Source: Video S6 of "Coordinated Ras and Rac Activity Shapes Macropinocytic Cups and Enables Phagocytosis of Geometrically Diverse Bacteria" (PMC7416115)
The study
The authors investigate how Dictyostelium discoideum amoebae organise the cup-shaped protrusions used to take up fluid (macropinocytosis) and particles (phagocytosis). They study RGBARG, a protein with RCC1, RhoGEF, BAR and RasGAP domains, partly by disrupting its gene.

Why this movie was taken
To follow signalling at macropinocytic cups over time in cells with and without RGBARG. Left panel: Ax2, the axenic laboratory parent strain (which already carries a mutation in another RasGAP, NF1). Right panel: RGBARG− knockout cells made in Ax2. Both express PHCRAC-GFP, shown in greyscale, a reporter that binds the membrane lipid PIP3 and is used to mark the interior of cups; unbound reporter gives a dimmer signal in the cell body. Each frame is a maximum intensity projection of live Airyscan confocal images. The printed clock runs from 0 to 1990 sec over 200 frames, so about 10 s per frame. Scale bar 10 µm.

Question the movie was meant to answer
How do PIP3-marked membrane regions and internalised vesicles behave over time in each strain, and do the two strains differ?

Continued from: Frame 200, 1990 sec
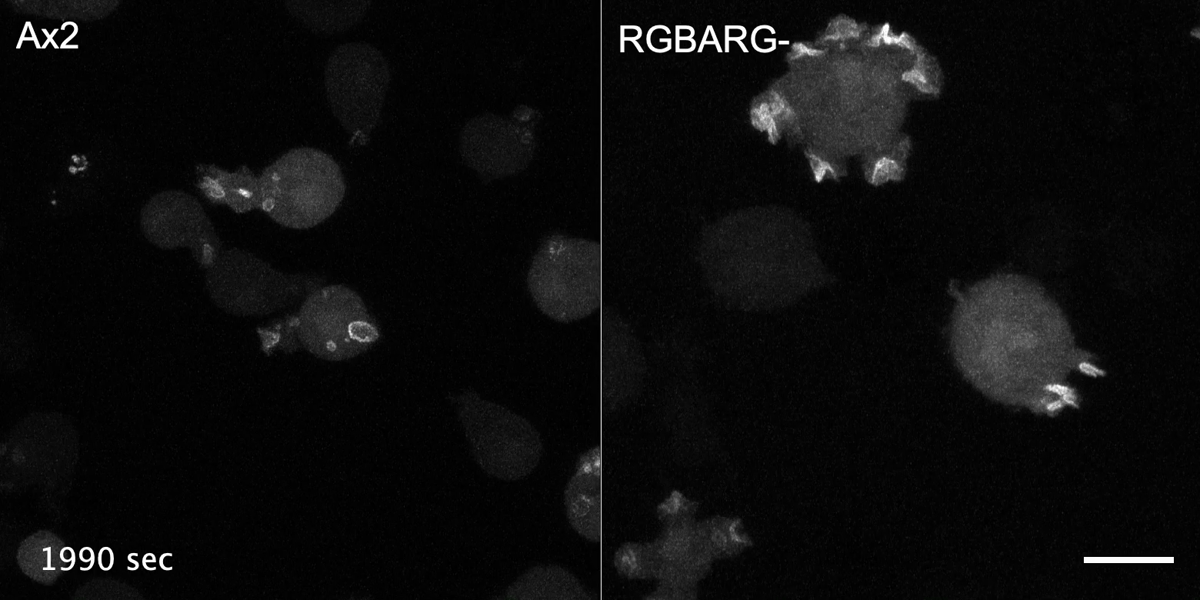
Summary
Dictyostelium feeds by raising cups from membrane patches rich in active Ras and PIP3. In general, actin assembles around such a patch, the cup seals, and phosphatases strip PIP3 from the vesicle. PHCRAC-GFP reports only the PIP3 part of this cycle here.

Ax2 cells keep one to several domains, often at protruding ends, and these occupy on average about 10–20% of the margin. They fold them into rings that move inward and fade, usually within about a minute (160–230, 640–750 sec), while new domains open elsewhere. Protrusions often retract as their domain seals or is lost (320–370, 440 sec).

The two bright knockout cells carry ruffles and small cups around much of their margin (0, 380, 680, 1130 sec), about half of it on average while they are active. PIP3 also spreads as broad, speckled domains without obvious cups, which then break into many small ones (190–380, 450–540 sec). Ruffles shed small rings that fade while the neighbouring domain persists (1210–1340 sec), and the round cell also makes and clears large cups (860–970, 1000–1070 sec). That cell falls silent by 1660 sec and restarts locally from about 1770, while the upper cell is still widely ruffled at 1990.

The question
In both strains, PIP3 domains form, resolve into probable vesicles and lose PIP3, so RGBARG is not essential for closure or clearance. Large knockout rings clear in roughly a minute, much like those followed in Ax2, though few were measured. The strains appear to differ in domain extent and persistence. A stretch of margin active at one moment is active again three minutes later about 60–65% of the time in the bright knockouts (before the round cell's shutdown), against about 5–30% in four Ax2 cells. Much of that reflects how much of the knockout margin is active, and three of the four Ax2 cells also move faster. In other Ax2 cells, cups can close at the lip, ending the domain, or at the base, leaving it to make more vesicles (PMC7614961). The bright knockouts look biased toward the second outcome (1210–1340 sec), which fits RGBARG restraining Ras/PIP3 domains.

The movie answers the question partly. Turnover in both strains is clear, but the strain difference rests mainly on two cells. The dim neighbour, the lower-left knockout and the round cell's silence show wide variability. Projections cannot prove sealing, nor separate cups from signal on the upper or lower surface.

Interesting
1. The bright knockouts are about 17 µm across, with two and a half to three and a half times the footprint of most Ax2 cells. Larger size, perhaps from failed cytokinesis or flatter spreading, could itself allow more domains, although the large dim neighbour often had few. In another movie of the study, mutants of the NF1-containing parent also have larger footprints and wider signal at their edges, so size remains a confounder. Test: count nuclei, compare size-matched cells and re-express RGBARG.

2. The speckled domains enlarge the footprint of both bright knockouts (the upper one by about a quarter, 440–490 sec) and briefly that of an Ax2 cell (50–90 sec). They could be basal PIP3 waves, which are common when NF1 is lost (PMC5154761); loss of RGBARG might favour them. The spreading is clear, its surface unknown. Test: image the lower membrane by TIRF alongside full volumes.

3. The round knockout switches off all visible PIP3 domains by 1660 sec and restarts in one sector. This could be a whole-cell excitability switch without RGBARG, or stress. The silence is clear, its cause unknown. Test: image active Ras and PIP3 together, with varied light dose and longer recordings.

4. Protrusions retract as their PIP3 domain closes or disappears in Ax2. The round knockout draws in its corners as its domains fade (1550–1660 sec), and the lower-left one loses its arms when its domains go (750–840 sec). PIP3 domains may sustain protrusions, but this is correlation. Test: co-image actin and acutely inhibit PI3-kinase.

